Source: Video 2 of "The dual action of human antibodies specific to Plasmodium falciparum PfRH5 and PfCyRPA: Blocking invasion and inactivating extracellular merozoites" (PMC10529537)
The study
The authors film live Plasmodium falciparum blood-stage parasites (clonal 3D7) with human red blood cells, in the presence of monoclonal antibodies against the parasite invasion proteins PfRH5 or PfCyRPA, or a control antibody (EBL 040, against Ebola virus). They score how merozoites, the forms released from a schizont, behave and how long each step takes.

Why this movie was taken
It is the example for R5.004 IgG at 22 µg/mL, a human antibody that binds PfRH5 at the site where it contacts the red cell protein basigin. S1 Video is the control antibody. Single panel, transmitted light in greyscale; no fluorescent marker is mentioned. Black arrows added by the authors point to selected parasites outside red cells. The printed clock appears to be minutes:seconds, from about -3 s to 9 min 59 s; the paper does not define its zero. Playback is 10x live speed. No scale bar is given.

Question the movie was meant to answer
With this antibody present, how do released merozoites interact with red cells, and what becomes of them during the recording?

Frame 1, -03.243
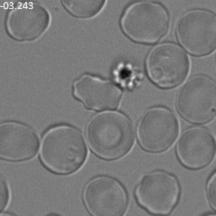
A mature *P. falciparum* schizont sits among human red cells, its daughter merozoites packed in a rosette around the dark residual body, where the haemozoin left from haemoglobin digestion is concentrated. From other work, egress requires breakdown of the vacuole and host membranes. A freed merozoite then binds a red cell, deforms it strongly, and reorients its apex. PfRH5, in complex with PfCyRPA and PfRipr, next engages basigin, a step linked to a calcium signal at the contact and needed before the tight junction forms and the actomyosin motor drives entry. The host cell often crenates afterwards (echinocytosis) and recovers. R5.004 covers the basigin site on PfRH5, so the experiment asks which of these steps still happen and where merozoites stall; attachment and deformation would be expected to survive.

The schizont is at or very near rupture: individual merozoites are resolved, no host outline is clear around them, and a few sit off to one side, perhaps already loosening. None has visibly dispersed. Two red cells hold internal structures, possibly younger parasites or vacuoles. The adjoining red cell and another further away are already irregular or crenated, so those shapes cannot later be credited to invasion.

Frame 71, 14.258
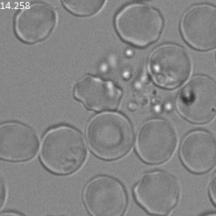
The schizont has now ruptured, and its merozoites are free among potential host cells. One merozoite is pushed out at about 0.5 s while the rosette still holds, and the whole cluster has burst by 1.8 s, so clock zero probably marks egress. The rosette's earlier stability suggests the membranes still confined the merozoites, rather than some having already loosened. Sudden membrane failure throws the haemozoin-bearing residual body against the neighbouring red cell; it lingers at that cell's lower edge for several seconds and reaches the next cell by 13 s. Faint grey rings left among the merozoites may be vesiculated membrane.

That neighbouring red cell, which holds internal structures, probably undergoes the first host deformation. Between about 5 and 9 s its margin becomes uneven where merozoites and the residual body meet it, and its interior pattern is strongly disturbed; it is rounder by 12 s. Merozoites binding and bending the membrane would do this, though a push from the expelled material or tilting could contribute. Several merozoites now lie at or over this cell and the crenated cell, but overlap in projection does not prove attachment, and no entry is visible. R5.004 evidently did not prevent this egress, as expected for an antibody against a later step.

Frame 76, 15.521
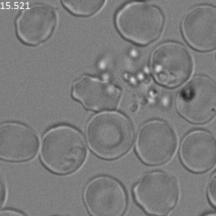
The freed merozoites are still searching for host cells, and most move like loose particles. Over 1.3 s several shift by about their own width and drift in or out of focus, roughly what Brownian motion would do to a body about 1 µm across, so active motility need not be invoked. Four now form a loose chain reaching the edge of the red cell with internal structures, possibly touching each other or simply aligned in projection.

The merozoite overlying that red cell behaves differently: the cell shifts slightly and the merozoite stays close to the same place near its margin, which fits early adhesion, though so short an interval cannot establish it. No wrapping or entry is visible, and the cell's internal outlines persist, making a resident parasite or vacuole more likely than a new contact. The crenated cell keeps its earlier shape. PfRH5 normally acts after this stage, so nothing here yet tests R5.004.

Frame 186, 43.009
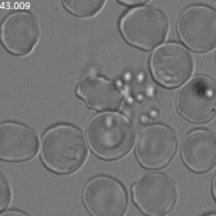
The merozoites now make repeated contacts with red cells, and some probably bend the host membrane. The one overlying the red cell with internal structures keeps nearly the same place on it until about 18 s, roughly 5 s in all, then fades, so it may have adhered briefly. Near 20 s, another merozoite sits where that cell's margin is drawn to a point, and the cell below has its edge pulled flat between two others. The first cell is round again by 22 s. The second releases one merozoite, but another slides over its upper-left edge and stays over it from about 22 to 30 s, with the outline there still somewhat flattened. Such deformation fits the early, actomyosin-powered interaction before PfRH5 engages basigin. Anti-PfRh5 IgG left deformation intact in other live imaging (PMC4344246), and R5.004 appears to leave it possible too.

Other contacts last several seconds: one merozoite stays at the lower margin of the cell with internal structures from about 34 s, another stays beside the residual body from about 26 s, and several gather along the crenated cell. Two now overlie the biconcave cell, where attachment is uncertain. No entry or new echinocytosis is evident, but it is too early to call this a block.

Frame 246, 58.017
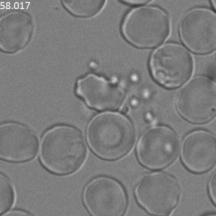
The merozoites keep making and breaking contact with red cells, and none visibly enters one. The clearest encounter is on the cell to the right of the biconcave one: by 48 s three merozoites line its upper margin, which looks slightly flattened beneath them. Within about 2.5 s the row has broken up. One merozoite then overlies the edge until about 53 s, and by 58 s the cell is round again with one over its face and others just above. This suggests weak, reversible adhesion, possibly with slight deformation, a stage R5.004 is not expected to block.

Two earlier candidates for attachment weaken. The biconcave cell is clear of merozoites by 48 s and unchanged in shape, and the merozoite beside the residual body shifts around it and is gone from view along with it by 58 s, so it was probably not held firmly by the red cell. A merozoite now sits in a notch of the crenated cell, but that shape predates egress. No new echinocytosis appears, though one minute is still too early to infer a block.

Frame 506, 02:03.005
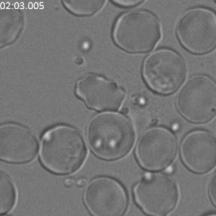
The merozoites remain outside red cells two minutes after egress, moving from one potential host to the next without progressing past contact. One appears near the edge of the biconcave cell at 1:09, one is elsewhere over that cell at 1:30, one lies over its centre by 1:51, and two overlie it now, yet its rim and dimple stay intact. Its right-hand neighbour has merozoites sliding over its face and margin until 1:51, then only at its edges, without lasting deformation. This fits weak, reversible adhesion, though some may simply hover above the cells.

The longest apparent attachment is at that neighbour's upper margin, where one merozoite sits from about 1:06. It keeps its place while the cell moves, and a gap opens between them at 1:33 and again now, so the glass probably holds it more than the cell does.

In other live imaging, contact to the start of entry averages 9–13 s, entry takes 10–11 s, and echinocytosis usually follows 31–38 s later (PMC4344246). None of this sequence is evident here; the crenated cells were irregular beforehand. R5.004 is therefore probably stopping merozoites before the PfRH5–basigin step takes effect, but about half of clear contacts fail without antibody in that study, so the control matters.

Another merozoite stays beside a small body at the egress site, perhaps held by membrane remnants or the glass. A dark body resembling the residual body reappears at 1:19, so its earlier loss probably reflected drift or focus.

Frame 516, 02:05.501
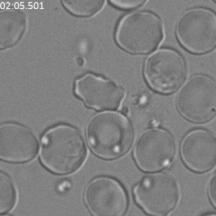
The merozoites are still sampling red cell surfaces without holding on. Over 2.5 s the two overlying the biconcave cell move apart, one reaching the cell's margin, while its rim and dimple stay intact. Such independent movement argues against firm attachment and fits loose, sliding contact or Brownian motion just above or below the membrane.

On the right-hand neighbour, a merozoite outside the lower margin at 2:04.3 lies just inside the outline by 2:05.5. This could be mistaken for entry, but it takes about a second, with no visible indentation or constriction, whereas entry usually takes about ten seconds. The merozoite has probably shifted over the cell's face. A similar shift occurs on the cell below.

Two merozoites in the open space turn and move together, so they may be stuck to each other, though this cannot be credited to antibody cross-linking. On the lower-left red cell, which also holds internal structures, the merozoite at the upper-left margin stays close to the edge, perhaps weakly adherent. No new deformation or echinocytosis appears.

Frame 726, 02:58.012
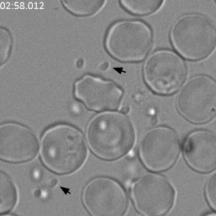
At three minutes the merozoites are still outside the red cells, and some have stopped travelling without a host. The pair in open space, which I thought might be stuck together, separated by 2:14. By 2:31 both are in focus below the lower-left red cell, probably settled on the glass; the farther one still rocks in place, while the authors' arrow marks the nearer one. The other arrow marks a merozoite that drops into focus above the crenated cell only at about 2:53 and already looks bean-shaped rather than round.

The merozoite at the upper margin of the biconcave cell's right-hand neighbour again looks attached from 2:14 to 2:49. Yet the cell shifts beneath it while the merozoite keeps its place, and a gap opens by 2:58, so glass probably holds it more than the cell does. Another merozoite stays wedged at the upper-left margin of the lower-left cell, where that cell meets its neighbour, for about 50 s, then leaves that spot by 2:57 without entry. This is long enough for an invasion to have been completed, so it fits adhesion that cannot progress, or simple trapping.

The dark body at the far-right cell drifted in by 2:49 and is probably the haemozoin-bearing residual body. With no new echinocytosis, these contacts still fit a block by R5.004 before junction formation, though the control is needed.

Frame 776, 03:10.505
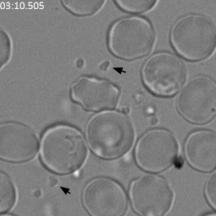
The merozoites are dividing into two groups: some drift freely past red cells, while others have settled on the glass and are beginning to change shape. The arrowed one above the crenated cell goes from bean-shaped to four-sided by about 3:08, while its neighbour and the farther merozoite below the lower-left cell stay compact. Because only one changes in the same focal plane, this is probably real remodelling rather than focus.

Over 12 s a drifting merozoite slides from the face of the lower-left cell to its lower margin, stays there for several seconds, then lies just outside it. Others cross the biconcave cell, whose rim and dimple stay intact. These mobile ones look bright, probably because they float off the focal plane, so much of this overlap may not be contact. Another keeps its place beside the crenated cell as that cell shifts away, so it is probably held by the glass or its other neighbour.

The residual body sharpens into a compact dark mass, supporting its identity as haemozoin. It leaves the far-right cell and rests against the neighbouring cell's margin from about 3:04. Because a body with no invasion machinery can linger there, proximity alone is weak evidence of merozoite adhesion.

No entry or clear new echinocytosis appears; the lowest cell's angular outline was already present.

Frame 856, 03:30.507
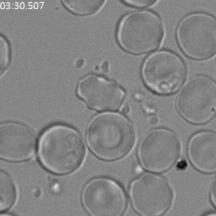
The settled merozoites now change form outside any host. The arrowed one above the crenated cell puts out a lobe at about 3:13, and by 3:18 a small body lies apart from it, probably a lobe whose connection is too thin to see, or a piece it has shed. The nearer one below the lower-left cell develops faint extra lobes by 3:20. At the egress site, a bright merozoite that had been parked and round elongates between 3:13 and 3:28. The farther merozoite below the lower-left cell and the arrowed one's neighbour remain compact, so the parasites do not all change together, which argues against focus. New rings become amoeboid within minutes inside red cells in other work (PMC12116788); these parasites may be attempting something similar without one, although degeneration is possible.

The free merozoites still pass over red cells without committing. One lies outside the lower-left margin of the biconcave cell's right-hand neighbour at 3:16, inside the outline at 3:20 and 3:24, and outside again by 3:26. Such a return fits movement over or under the cell, or loose adhesion, rather than entry. The biconcave cell is clear of merozoites by 3:30, its dimple intact.

The residual body is free by 3:14 and touches the neighbouring cell again by about 3:24, so passive motion alone can produce repeated contacts. With no visible entry or new echinocytosis, a block before junction formation remains the likely reading.

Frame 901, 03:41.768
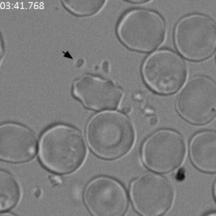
The egress-site merozoite is now drawn out and appears linked to the parasite beside it by a thin beaded strand from about 3:38, while free merozoites still reach red cells without becoming committed to them. A process extended between two spreading parasites would look like this, though shared membrane remnants could too. The small body beside the changed merozoite above the crenated cell stays separate, and the newly arrowed one next to it is still compact. Below the lower-left cell a drifting merozoite settles against the lobed one, so that patch probably contains more than one parasite.

The best-tracked contact again ends without visible entry. A merozoite waits at the lower-left margin of the biconcave cell's right-hand neighbour until 3:34, lies inside the outline at 3:36 and 3:38, then fades along the margin and is no longer distinct by 3:41. No pinching or indentation accompanies this, so it probably drifted over or under the cell and out of focus, though its exit is not seen.

The residual body makes a similar crossing: it overlaps the same cell's margin at 3:39 and lies outside again by 3:41. As it has no invasion machinery, this supports passive movement as a sufficient explanation for such overlap.

Another merozoite stays near the contact between two cells at left for about 10 s, perhaps weakly adherent or wedged. No new echinocytosis appears, so the proposed block still fits.

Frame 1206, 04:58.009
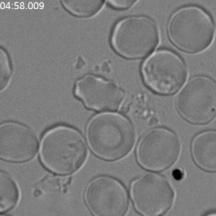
All the settled groups of merozoites are now changing form without having entered a host. The newly arrowed one above the crenated cell is oval until 3:54, diamond-shaped at 4:06 and triangular by 4:19; it narrows at 4:45 and is triangular again at 4:58. Its neighbour gains further lobes from about 4:33 to 4:45. Below the lower-left cell, clustered merozoites have become an irregular patch with thin extensions, while the single one farther out stays compact until about 4:45. At the egress site, the drawn-out merozoites have become a granular, branching chain by 4:13, whereas the round one near the biconcave cell's right-hand neighbour is unchanged for most of the interval.

Just-invaded parasites are known to turn amoeboid as they become rings, and these merozoites probably attempt a similar change outside a cell. The repeated reshaping and the staggered starts of neighbours favour active cytoskeletal or membrane remodelling over focus or simple collapse, but degeneration remains possible. In the control-antibody movie S1, merozoites settled on the glass are still compact at this time, so settling and illumination alone do not explain it.

No entry or new echinocytosis is visible. Few free merozoites still drift, and the residual body stays put from 3:54, probably settled.

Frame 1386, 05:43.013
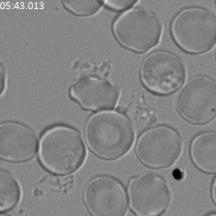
The extracellular merozoites continue to change form without entering a host. The later-arrowed one above the crenated cell stays broadly triangular until 5:35, but by 5:43 it has become a wider, lobed outline. Its neighbours look lobed too, and the parasites below the lower-left cell form a lacier patch of thin branches; the single merozoite farther out, compact for so long, has become lobed as well. From other work, new rings are amoeboid, so these merozoites may be undergoing ring-like remodelling outside a cell, probably powered by their cytoskeleton. Several outlines change in the same last 8 s, however, so a small focus shift may exaggerate the step, and degeneration remains possible.

Inside the red cell with bright inclusions, up and to the right of the egress site, the internal pattern rearranges. That cell already held structures before egress, so this is more likely a resident parasite or vacuoles than a new invasion. The residual body stays in place, and no entry or new echinocytosis is visible. If R5.004 blocks entry here, it evidently does not stop these later shape changes.

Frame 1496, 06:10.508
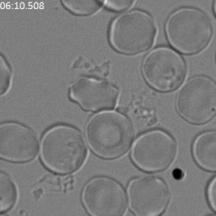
The settled merozoites hold their spread, branched form outside any host, while nearby red cells continue to shift. The patches above the crenated cell and below the lower-left cell keep their irregular outlines through these 27 s, so the change seen at 5:43 was not just a momentary focus shift. Their fine lobes still vary slightly. This fits ring-like remodelling without entry, but degeneration would look similar. The biconcave cell's right-hand neighbour drifts into contact with it, while the patches and the residual body barely move, supporting attachment to the glass.

Inside the upper-right cell with bright inclusions, the bright spots fade gradually, leaving a dark curved feature, as the cell shifts toward its neighbours. A resident parasite changing shape or the cell tilting could explain this. The lower-left cell shows a clearer branched pattern, either a resident parasite or one spread over or under it. I see no entry or clear new echinocytosis, consistent with R5.004 blocking invasion.

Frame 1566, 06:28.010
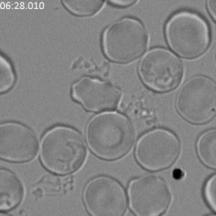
The extracellular parasites hold their positions and branched outlines, so most of the motion now belongs to the red cells. The patches above the crenated cell and below the lower-left cell stay put, as does the granular group at the egress site, which also consists at least partly of remodelled merozoites, while the crenated cell shifts slightly. The biconcave cell's right-hand neighbour, which had drifted against it, separates again, so that contact was loose. These outlines fit merozoites spread on the glass in a ring-like form, but their near-constancy here cannot separate living remodelling from degeneration.

Inside the upper-right cell, the dark curved feature gives way to a bright, curved group near the lower margin by about 6:19, which is still changing at 6:28. Because the bright spots return, their earlier fading was not a lasting loss; a resident parasite changing shape is plausible, though the drifting cell may be tilting. The lower-left cell's curved pattern blurs, then sharpens, so focus probably contributes. No entry or new echinocytosis is visible.

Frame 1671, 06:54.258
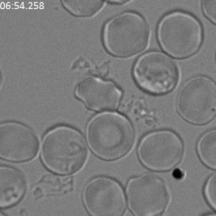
The extracellular parasites remain anchored and branched while red cells rock and drift around them. The patches above the crenated cell and below the lower-left cell hold their outlines for another 26 s, with only small changes in their fine lobes, so ring-like remodelling without a host has either slowed or become too subtle to tell from degeneration.

Inside the upper-right cell, a bright band spreads along the lower-left margin by 6:37, but the cell's dark rim thickens at the same time and its neighbours shift. This makes tilting or a change in height a better explanation than parasite movement, and it weakens the earlier suggestion that these inclusions were reshaping themselves. The curved pattern in the lower-left cell shortens and breaks up, which focus could also explain.

The biconcave cell's right-hand neighbour drifts up against the stationary residual body, another passive contact. No entry or new echinocytosis is visible.

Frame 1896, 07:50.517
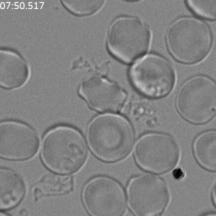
The parasites outside red cells stay anchored but are still being remodelled. Below the lower-left cell, the single parasite farther out hollows and draws into a thin, elongated outline, and by about 7:28 a fine continuous line joins it to the lacy branches beside it, leaving an angular edge that persists to 7:50. Above the crenated cell, the rounder middle of the patch is lost and its right part thins into fine lines. This fits slow ring-like spreading, though a degenerating membrane flattening on the glass could look similar.

Inside the lower-left cell, a curved feature reaches downward at 7:21, then draws into a compact loop by 7:41. The cell's outline holds steady, so focus alone, suggested earlier, now seems less likely. An amoeboid resident parasite is plausible, as this cell held structures before egress, but one spread above or below it remains possible. The upper-right cell's bright spots also regroup, but that cell drifts until it overlaps its neighbour.

That neighbour turns angular by about 7:21 and stays so through 7:50, with no merozoite seen entering, so this is weak evidence for invasion-linked echinocytosis; tilting may contribute. The residual body changes outline in place, probably by turning. No entry is visible.

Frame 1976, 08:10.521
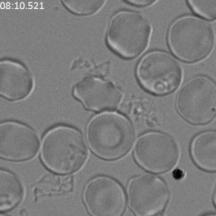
The cell with bright inclusions breaks its loose contact with the angular neighbour and drifts toward the next red cell. Its thick dark rim and bright marginal band fade together, supporting tilt or height as the source of that band. The inclusions nevertheless persist and resolve into a small ring near the lower margin by 8:04, so they are real structures. A vacuole or a resident parasite could look like this. Since the cell held inclusions before egress and no entry was seen, the ring is not evidence of new invasion.

The neighbour stays angular after separating, so contact alone does not explain its shape; its cause remains open.

In the lower-left cell, the compact loop loosens into small fragments near the right margin, consistent with an amoeboid parasite in or over the cell. The extracellular patches remain anchored, their edges now thinner and more angular. Because both patches change alike, focus may contribute, and ring-like spreading still cannot be separated from degeneration. The residual body turns in place. No entry is visible.

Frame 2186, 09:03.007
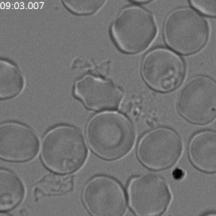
The parasites outside red cells have settled into a nearly fixed state nine minutes after egress. The patch above the crenated cell holds its branched outline through these 52 s, and the one below the lower-left cell stays put and only looks fainter, so further ring-like spreading is no longer detectable; arrested living parasites and degenerating ones would look alike.

Structures inside two red cells still move. In the cell with bright inclusions, the small ring lengthens, rounds up again, then becomes a lobed cluster by 9:03, while the cell outline changes little. An amoeboid resident parasite fits, though vacuoles turning or shifting in depth could do this. In the lower-left cell, fragments near the right margin gather toward the lower margin, again suggesting a mobile parasite in or over the cell.

The angular neighbour briefly touches the inclusion-bearing cell near 8:45 and separates, still angular. The biconcave cell's right-hand neighbour drifts away from it, leaving the residual body in place. No entry or clear new echinocytosis appears, consistent with R5.004 blocking invasion.

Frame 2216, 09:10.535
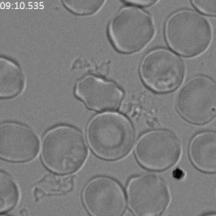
The inclusion inside the upper-right red cell keeps changing while the extracellular parasites stay anchored. Over 7.5 s its lobed cluster flattens into an elongated band along the lower margin. The change is gradual and the host outline stays nearly round, so an amoeboid resident parasite still fits. The lobes also lose contrast, however, so a structure turning or leaving focus could explain part of it. In the lower-left cell, the fragments near the lower margin remain with only small changes.

The branched patches keep their places and general form, so there is no further sign of ring-like spreading, and living parasites still cannot be told from degenerating ones. The crenated cell's projections soften and shift slightly, but its irregular shape predates egress and this is not a clear recovery. The biconcave cell's right-hand neighbour drifts back against it, reversing the recent separation, while the residual body appears more faceted without moving away, probably by turning. No merozoite entry is visible.

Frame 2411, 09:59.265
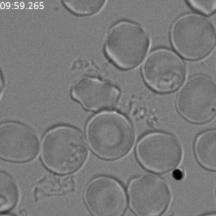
The recording ends with the merozoites still outside red cells: I have seen no entry in the ten minutes since egress. The patch below the lower-left cell keeps its branched outline, while the right part of the patch above the crenated cell thins by 9:59. Retraction, degeneration or a small focus change could each explain that. The outcome fits R5.004 preventing PfRH5 from engaging basigin while leaving egress and early contact possible, but one schizont without its control cannot prove it.

Inside the cell with bright inclusions, the band becomes a loop, breaks into a cluster by 9:43, then lengthens again. In the lower-left cell, fragments form a curved strand near 9:51 and scatter again. Such repeated reshaping suggests amoeboid resident parasites, though focus or turning may contribute.

The angular neighbour becomes more scalloped from 9:26, then partly smooths as it drifts against the inclusion-bearing cell. Tilting or mild echinocytosis could do this, but no invasion is seen to cause it. The residual body looks rounder, probably having turned.

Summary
A *P. falciparum* schizont releases merozoites that must bind a red cell, deform it, engage basigin through PfRH5, form a tight junction and enter. Here one merozoite is pushed out at about 0.5 s and the rosette has burst by 1.8 s, so egress proceeded with R5.004 present. Through the first minute, merozoites made repeated contacts, and red cell margins were probably deformed at about 5–9 s and again near 20 s, mostly recovering within seconds. Until nearly four minutes they crossed or touched several cells without visible entry. The longest apparent attachments, at one cell's upper margin from about 1:06 and at another's edge for about 50 s, also ended without entry. Some contacts were probably passive, since the residual body made similar ones. From about 2:30 merozoites settled on the glass, and from about 3 minutes they began, one after another, to change shape; by 5:43 they were branched patches that stayed anchored to 9:59. This fits ring-like remodelling without a host, though degeneration is not excluded. One red cell became angular by 7:21, with no invasion seen to cause it.

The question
The movie answers this partly. With R5.004, released merozoites still reach red cells and probably deform some briefly (5–9 s, 20–24 s), but contacts are reversible (48–58 s, 2:03, 3:16–3:41). I saw no entry and no echinocytosis clearly linked to a merozoite. Those that can be followed end outside red cells, remodelled into irregular patches; others leave view or focus, so not every fate is known. In the control movie S1, an entry and the resulting intracellular parasite can be recognised, so entry is visible by this method. The pattern fits other live imaging in which anti-PfRh5 IgG gave no invasions in 42 schizont ruptures while deformation stayed normal (PMC4344246), and R5.004 blocks PfRH5 binding to basigin in vitro (PMC6602525). One schizont cannot prove it, because about half of clear contacts fail without antibody in that live imaging, and the molecular step itself is not visible.

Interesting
First, settled merozoites become branched without entering a host, whereas in S1 eight that settled on the glass stay compact to the end of the recording. One parasite here went from filling 93% of its convex outline at 4:58 to about 60% by 8:43; the S1 parasites stayed at 82–100%. So egress, time, glass and imaging light do not by themselves start the change. Blocked invasion alone may not either: in S10, with Cy.007, the authors report no invasions and mostly unchanged merozoites. Perhaps R5.004 lets merozoites reach an activated state that normally follows contact, and the ring programme then runs without entry; work in invaded cells shows it uses factors already in the merozoite (PMC12116788). I am confident of the shape change and contrast, but the cause is a guess from single movies. Viability, membrane and rhoptry-secretion reporters, actin inhibition, and merozoites kept from red cells with and without R5.004 would test it.

Second, inclusions in two red cells, present before egress, kept rearranging to 9:59, between loops, clusters and bands. Amoeboid resident parasites are plausible (moderate confidence), but vacuoles, tilt or focus could contribute. DNA dye and z-stacks would tell.

Third, the residual body, which lacks invasion machinery, repeatedly met or overlapped red cell margins (3:04, 3:24, 3:39). Some apparent merozoite contacts may therefore be passive (fairly confident). Comparing contact durations with inert beads and immobilised merozoites would measure that background.

